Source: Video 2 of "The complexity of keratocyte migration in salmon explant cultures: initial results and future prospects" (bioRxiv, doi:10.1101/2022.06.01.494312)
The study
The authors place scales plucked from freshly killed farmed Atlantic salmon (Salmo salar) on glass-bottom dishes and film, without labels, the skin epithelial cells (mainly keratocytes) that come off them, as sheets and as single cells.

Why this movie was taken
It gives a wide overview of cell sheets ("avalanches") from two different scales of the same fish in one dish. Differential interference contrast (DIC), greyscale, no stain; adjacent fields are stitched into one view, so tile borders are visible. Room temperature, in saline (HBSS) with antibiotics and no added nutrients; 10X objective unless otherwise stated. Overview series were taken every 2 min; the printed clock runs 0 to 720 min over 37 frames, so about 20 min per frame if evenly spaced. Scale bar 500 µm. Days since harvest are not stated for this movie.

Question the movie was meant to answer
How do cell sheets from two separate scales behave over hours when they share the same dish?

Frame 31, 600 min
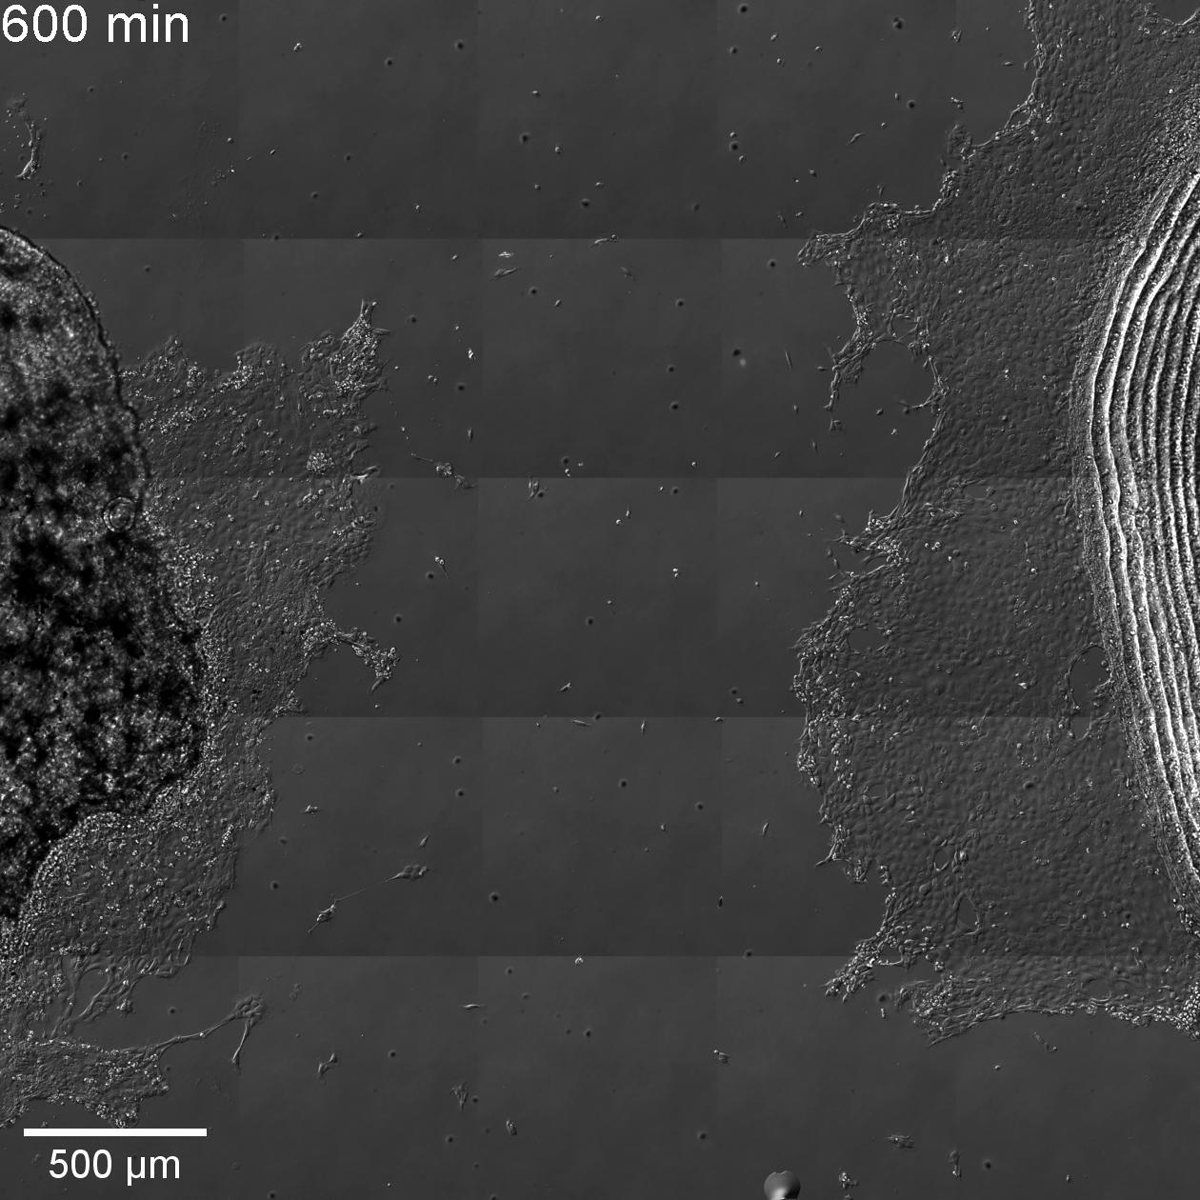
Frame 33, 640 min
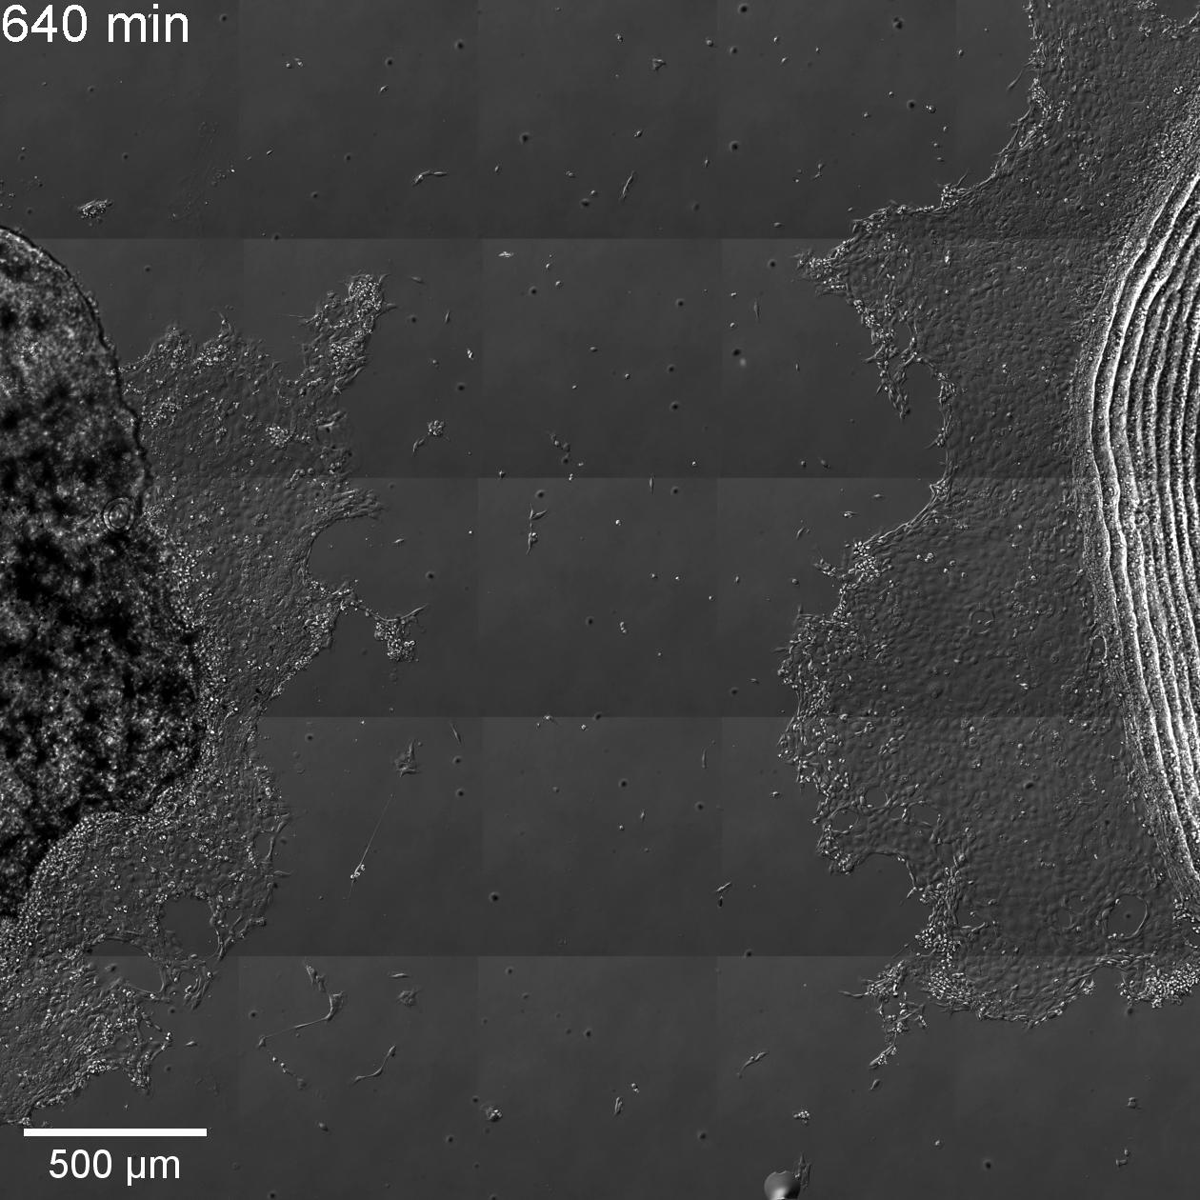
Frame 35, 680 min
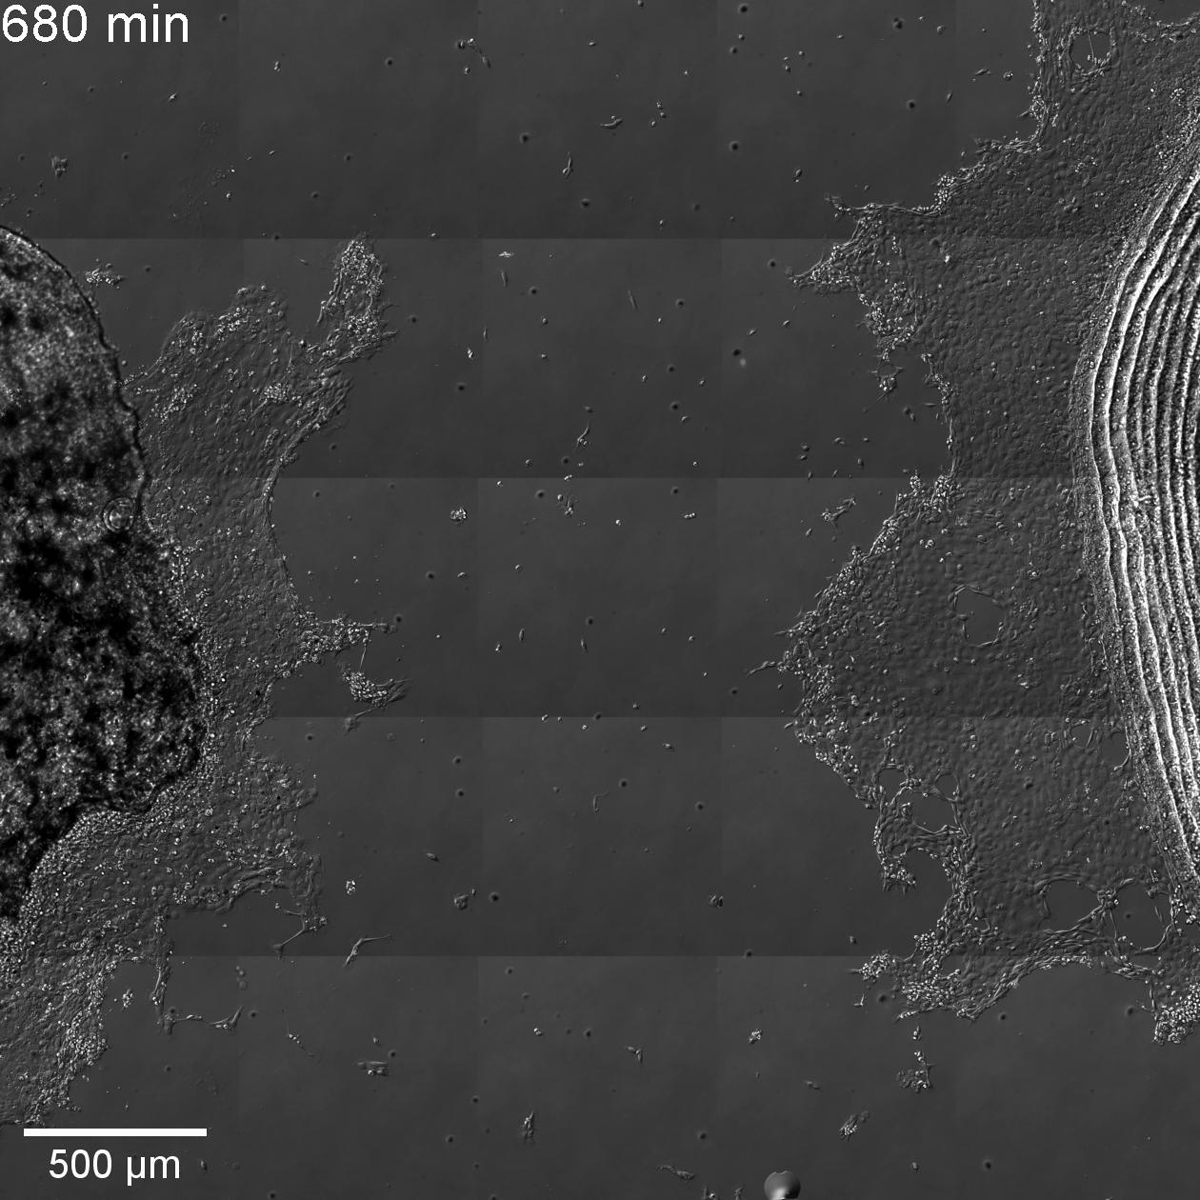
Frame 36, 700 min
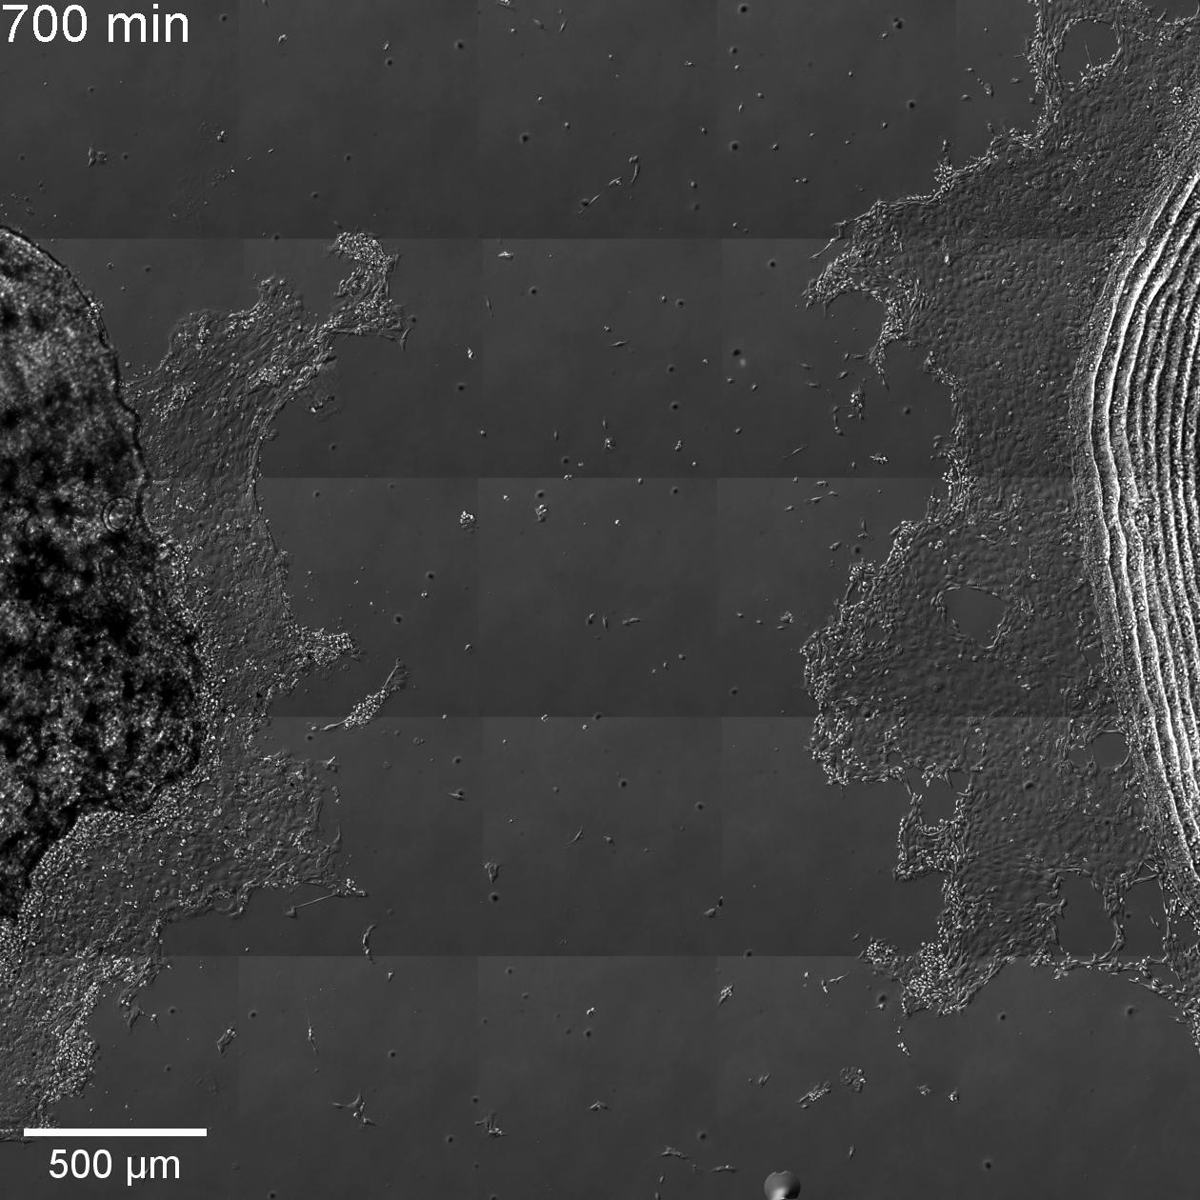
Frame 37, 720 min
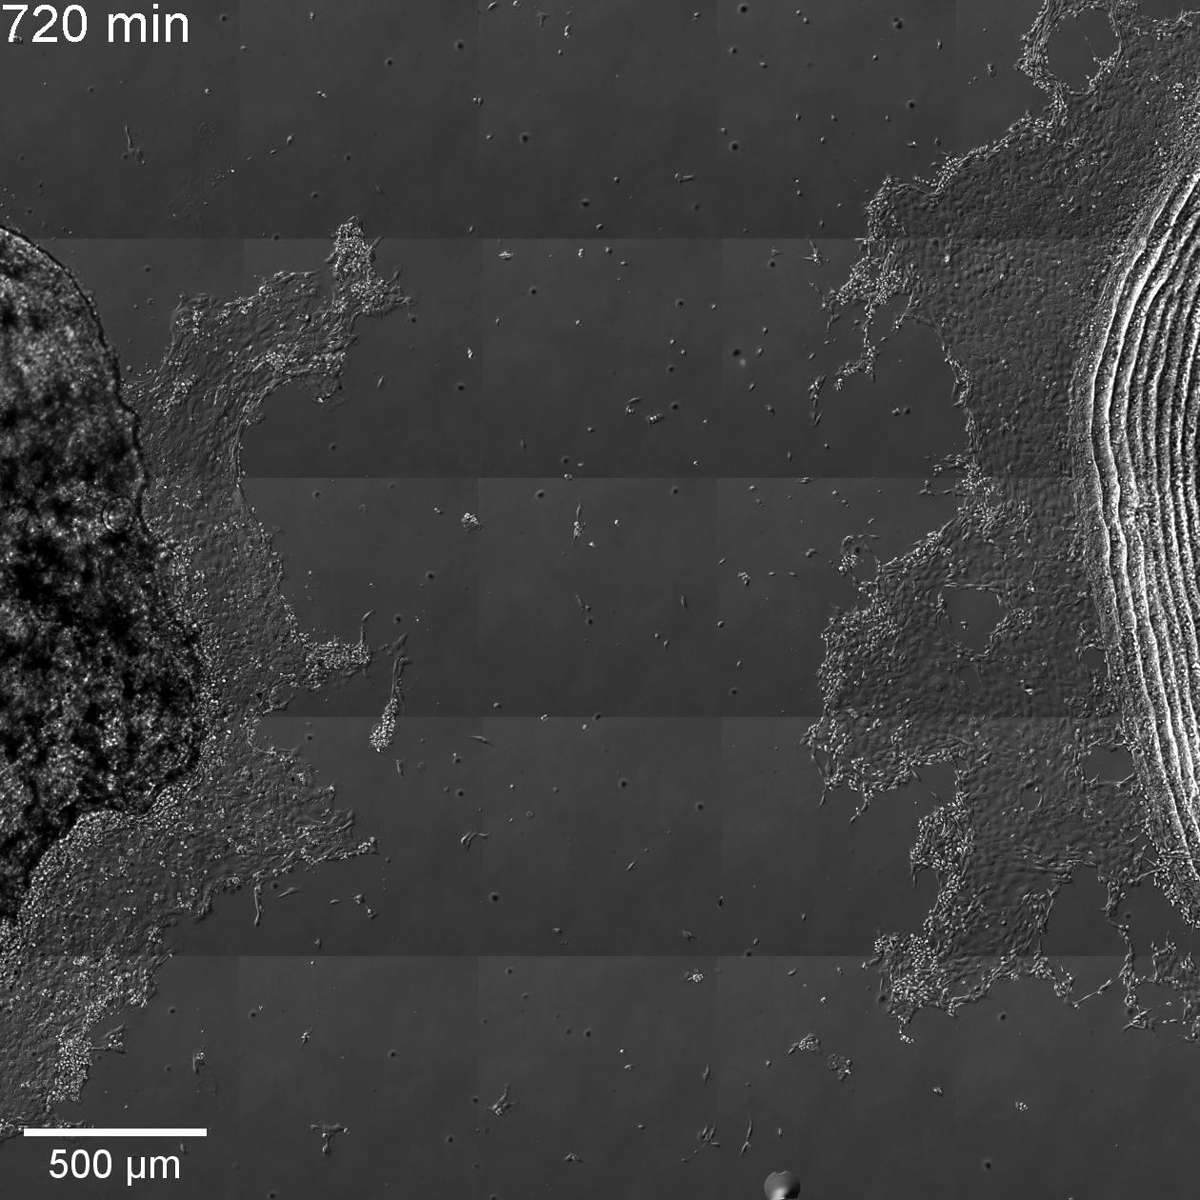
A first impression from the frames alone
Late gaps nucleate inside the pavement and stay open, unlike early gaps. Seen: gaps that opened at 60-200 min mostly closed, narrowed or moved. From 640 min a gap deep in the pavement grows from about 60 to 165 µm in an hour, with stretched cells around its rim, and other gaps join it. The gap barely gains area from 700 to 720 min, so growth may be saturating. Inference: the balance between closure and opening has switched, through rising contraction, weaker junctions or adhesion, or local cell loss. The cells next to the gap stay flat and continuous, which favours pulling apart over death but does not prove it.

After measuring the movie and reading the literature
Late holes in fish-skin sheet resemble early ones
Holes do open inside a sheet of salmon skin cells near the end of one 12-hour film, but two earlier holes opened about as deep, grew four times larger and stayed open for hours before closing, so the film ends too soon to say the late ones behave differently.

Sheets of skin cells leaving a fish scale must stay whole to cover a wound. The first reader saw gaps open deep in one sheet near the end of this film and proposed that, unlike earlier gaps, they no longer close. The decisive test, following late gaps as long as early ones, cannot be run: the film ends 60-80 min after the main late gap appears.

The gap is real. Nothing is there at 620 min; a ring appears at 640 min, and the clear area reaches about 125 µm equivalent diameter, hardly changing over the last 20 min. It begins about 310 µm from the outer free edge. Contrast and sharpness are steady.

The contrast with early gaps is not shown. Two gaps first segmented at 60 min lay 280-290 µm from the edge, grew to about 53,000 µm2, four times the late gap, and were last detected at 260 and 300 min. All four earlier deep gaps that became as large as the late one lasted at least 200 min. An hour after first detection, six of seven earlier deep gaps and two of two late ones were still open. Against this reading, three small earlier gaps vanished by 80 min, whereas none of three late deep gaps closed in 40-60 min. The numbers are too small and the watch too short to choose firmly.

Something does change late, across the whole sheet and before this gap. From about 480 min bright rounded bodies multiply, mostly near the edge, and the sheet loses area. Retraction and deterioration in unfed saline under repeated imaging could impair closure; this is inference. Video 1 opens two interior gaps at 700-720 min without a rise in interior rounding, but it has a bright clump at one edge and its sampled interior also shrinks after 480 min, so it shows recurrence rather than a healthy control.

Mechanism is untested. Between 660 and 680 min neighbouring cells move outward by an amount matching the area gained, but random places vary as much, no stretching precedes opening, and vectors in other intervals point inward. Two specks sit in the newborn ring and were absent before, so loss of a cell within the unseen 20 min remains possible.

The paper reports dispersal of approaching sheets but no interior gaps. Spontaneous holes that heal or persist are known in other epithelia. What remains new is the setting. The next step is to follow late gaps for at least four more hours in 2-min series, beside a fed or less-illuminated dish.

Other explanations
1. True switch from closing to opening (about 22%). For: the late count and the shrinking, rounding sheet. Against: follow-up shorter than the life of every earlier deep gap of its size or larger (4 of 4); the late gap is already at a plateau.
The next three concern mechanism and can coexist with either reading.
2. Local pulling-apart (about 55%). For: at 660-680 min the ring moves outward 4.0, 3.0, 2.2, 1.7 px at r=30, 38, 48, 60, a flux of about 625-760 px2 against 595-656 px2 gained. Against: the site's 2.8 px at r=40 is inside the random-site range of -3.6 to +3.4; 0.2 px at 640-660 min is also inside; no divergence before opening (-0.009 per 20 min); just before opening the ring at r=44 moves inward 1.9 px; at 680-720 min the few trackable vectors also point inward.
3. Loss or extrusion of a cell (about 25%). For: two specks (peaks 46 and 54) in the newborn ring. Against: nothing above 30 within 25 px in frames 27-32; early gaps also contain specks. Anything faster than 20 min is missed, and no death marker exists.
4. Deterioration of the unfed, imaged sheet (about 60% as contributor to the late state). For: checks. Against: Video 1 gaps form without a rise in interior rounding, though that sheet may be retracting.
5. Focus, drift or stitching artefact (<4%). A tile-column border near x~960 crosses the left part of the late gap (position judged from the seam), but a growing rim of real cells over five frames and steady contrast argue against it.

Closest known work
Nearest, PMC13469578 (opened, read in parts): a model of spontaneous holes in cell monolayers, citing MDCK experiments on soft gels; holes may be transient or persistent, and lifetime depends on activity and substrate friction. Same: interior holes, some closing and some lasting, with rim cells aligned. Differs: simulation and mammalian cells on gel. Left as new: only that such holes are seen in salmon keratocyte sheets on glass (one sheet measured, a second by eye).
PMC8918985 (opened, keyword passages): gaps under fish-scale keratocyte sheets behind leaders, travelling with the sheet. Differs: substrate-level gaps near the edge, not interior holes through the sheet.
PMC4309897 (not opened; abstract opening only): closure of imposed non-adherent gaps.
PMC12652764 and PMC10630148 (opened, keyword passages): zebrafish and salmon keratocyte sheet migration; no interior-hole dynamics in the passages returned.

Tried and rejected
Divergence before opening: none. Outward flux as proof of pulling apart: matches area gained in one interval but lies within the random-site null. First interior count included the left scale and was replaced by the right-sheet count. Closing by sweep of the outer flank: 9-10 px per 20 min scaleward at 160-220 min, but only 4-13 vectors on the inner flank, so only suggested. The Video 1 detector gives false hits on the scale; only gaps visible in a check were accepted, and their depth was not measured. My first wording that Video 1 is still expanding at the end was dropped, since a check shows its sampled interior shrinking after 480 min.

